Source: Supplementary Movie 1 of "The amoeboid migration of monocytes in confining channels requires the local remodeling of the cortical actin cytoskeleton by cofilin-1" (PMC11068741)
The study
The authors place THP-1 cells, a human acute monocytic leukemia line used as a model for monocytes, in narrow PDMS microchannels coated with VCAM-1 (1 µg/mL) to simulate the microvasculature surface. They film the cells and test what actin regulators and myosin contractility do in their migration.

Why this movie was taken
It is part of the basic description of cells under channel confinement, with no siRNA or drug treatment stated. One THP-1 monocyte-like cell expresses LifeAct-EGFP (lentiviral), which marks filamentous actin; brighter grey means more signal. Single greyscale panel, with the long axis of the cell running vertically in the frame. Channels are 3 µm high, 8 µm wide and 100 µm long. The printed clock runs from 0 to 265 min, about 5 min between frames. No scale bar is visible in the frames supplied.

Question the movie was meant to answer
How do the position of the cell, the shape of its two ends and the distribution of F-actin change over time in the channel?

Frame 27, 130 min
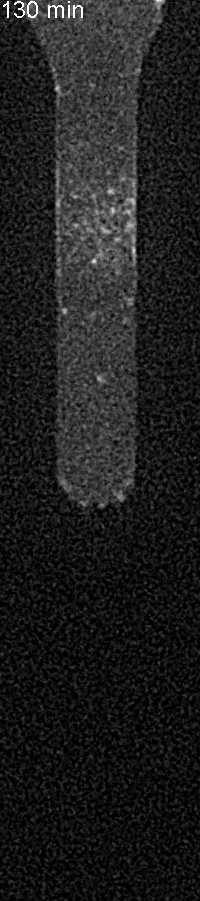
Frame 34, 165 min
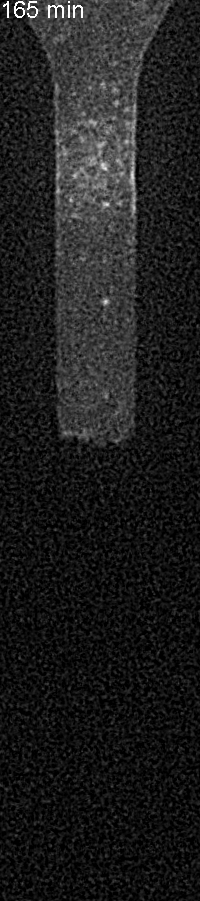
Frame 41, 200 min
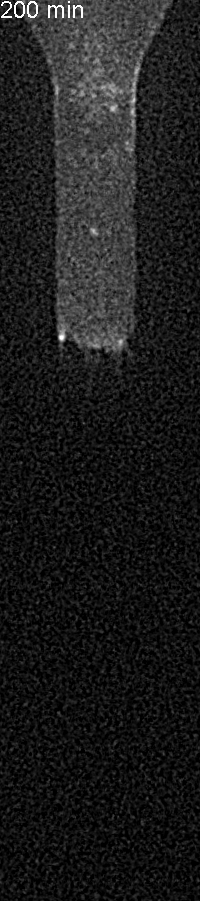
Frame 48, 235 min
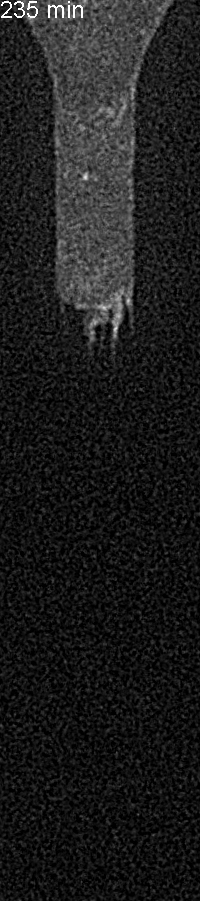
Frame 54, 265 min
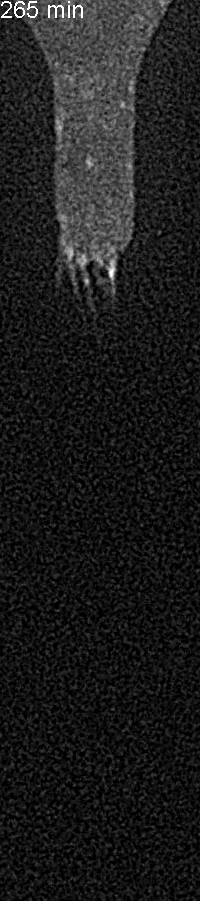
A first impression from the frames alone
The rear slows as the actin-coated, probably nuclear zone leaves the channel, the opposite of what removing an obstacle predicts. Seen: with the bright puncta and wall cortex still inside the channel (165-200 min), the rear retracts steadily at about 0.26 µm/min. Once that zone has faded into the mouth (from about 195 min), the rear falls to roughly 0.12 µm/min, and it recovers only partly after the dim region clears the mouth. Established: the nucleus is usually the stiffest cargo, so release from confinement should reduce drag. Inference: the compressed region with its actin cortex may supply traction by pressing on the walls, so leaving the channel removes a motor rather than a brake. Rear tethers strengthen over the same period and are a serious alternative cause, as is resistance at the unseen front.

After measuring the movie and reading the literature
Monocyte's rear slows as actin band disappears
In the one cell filmed leaving its channel, the rear slowed to about half speed at 195-200 min as a bright mid-body actin band faded, but it had slowed as much 80 minutes earlier with the band still inside, so the film does not support the idea that the band was driving the cell, and the true cause is untested.

First, what could not be tested: only 1 cell in 6 movies leaves its channel, and there is no nuclear, myosin or traction signal in it, no VCAM-1-free control, and no view of the front after about 90 min. Any cause is therefore inference.

The slowing itself is real. As the cell draws its rear along the channel after its front has entered a wider chamber, the rear falls from 0.24 to about 0.13 µm/min. Two edge trackers put the break at 195-200 min, strongly preferred over a straight line. The reported later recovery is not significant.

The comparison was too narrow. From 80 min, the rear first falls from 0.35 to 0.16 µm/min at about 115-125 min, with the actin patch inside the channel and brightening. The 0.24 phase is a rebound. So 1 of 2 slowings happened without loss of the patch. At 85-180 min patch brightness and rear speed are inversely related (rho -0.54), as reported for the central actin pool of dendritic cells. Over 85-260 min the relation is positive (+0.55; +0.36 with time removed), which favours the first reader, but display and focus variation make brightness a weak measure.

The patch is not shown to be the nucleus. Its trailing edge advances about 6 µm in 185-195 min, against about 1.4 µm for a nearby spot and about 2 µm for the rear, so it seems to fade as well as move out. The edge is noisy and the spot is not a faithful cytoplasm marker. A transverse border remains about 5.7 µm inside the mouth at 200 min and reaches it at about 245-255. If this is the back of the nucleus (inference), nuclear exit was unfinished when the rear slowed, so 'release should speed the cell up' was not tested.

Rival causes coincide. Rear fibres are clear by 190 min, with hints from 175, as the rounded rear linked by the paper with contraction is lost. But the fibre relation with speed vanishes once time is removed, rear-cap brightness does not clearly change at 195-200 min, and the spot slows at 180 min, before the rear. In the first slowing the rear leads the spot. No single cause fits both.

Movie 2 slows without an exit in view, so slowing is not specific to exit. Movie 5 has a ventral puncta patch in a nearly still cell. The paper shows this cell for 60 min only and does not discuss the event.

Verdict: slowing confirmed in 1 cell; motor interpretation not supported; cause undetermined.

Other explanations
1. Events at the unseen front or mouth, about 25%. For: the front leaves the frame at about 85-90 min, before both slowings; the spot slows before the rear in the second slowing (180 against 195-200). Against: in the first slowing the order is reversed (rear 115-125, spot about 135-150); nothing direct. The rear sped up, 0.29 to 0.35, after the front passed the mouth.
2. The probable nucleus is still passing the mouth as a load, about 12%. For: a transverse border is about 5.7 µm inside the mouth at 200 min and reaches it at about 245-255. Against: no nuclear label, a widening exit should ease passage, no significant speed-up afterwards; border contrast is near zero or negative at 145-190 min, so it cannot be traced securely back through the movie.
3. The first reader's motor model, about 8%. For: timing, 185-205 min, and the positive whole-period correlation (+0.55, +0.36 with time removed). Against: the equal or larger slowing at 115-125 min with the zone inside and brightening; the inverse relation at 85-180 min; the zone seems to fade as well as move out.
4. Tracking, drift, bleaching or display scaling, about 3% for the slowing itself. Against: two edge trackers agree. Stage drift was judged by eye from the fixed channel mouth, not measured. Zone brightness is less safe: body level falls when the zone peaks at 155, 175 and 185 min, suggesting focus or display changes.
Remaining about 7%: none of these.

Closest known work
PMC12307229 (passages opened), nearest: compressed dendritic cells build a central F-actin pool, in front of the nucleus, that pushes outward; its intensity correlates negatively with speed, and DOCK8-deficient cells lacking it are not slower under agarose. Same: confinement-linked central actin, and an inverse relation with speed (here only at 85-180 min). Differs: dendritic cells, labelled nucleus; the passages seen do not test rear speed on leaving a straight channel.
PMC6627020 (passages opened): HT1080 nuclei accelerate on leaving 10 µm² pores, not 75 µm² pores. Differs: tumour cells, short pores; the channel here is 3 x 8 µm with no nuclear label.
PMC4848558 (passages opened): Rho needed for tail retraction in macrophages and for monocytes in dense collagen; no channel exit in the passages seen.
PMC3808352 (abstract only): RhoA-dependent neutrophil uropod retraction. PMC10309577 (opened by word search, no matches; abstract only).
Left as new: only a description, in 1 cell, of two-step rear slowing with fading of a mid-body actin zone at a channel mouth.

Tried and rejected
First tracker failed at frame 32, misled by the bright zone (replaced). Break-point script crashed once (rerun). Fibres as sole brake: same-time and time-removed correlations do not support it; no lag analysis was run. Late recovery: not significant. Spot as a cytoplasm marker: imperfect, since it moved 0.06 µm/min at 0-40 min while the rear moved 0.23, and stopped after 245 min while the rear continued. Searches found no report of slowing on leaving a channel; openly licensed abstracts only.

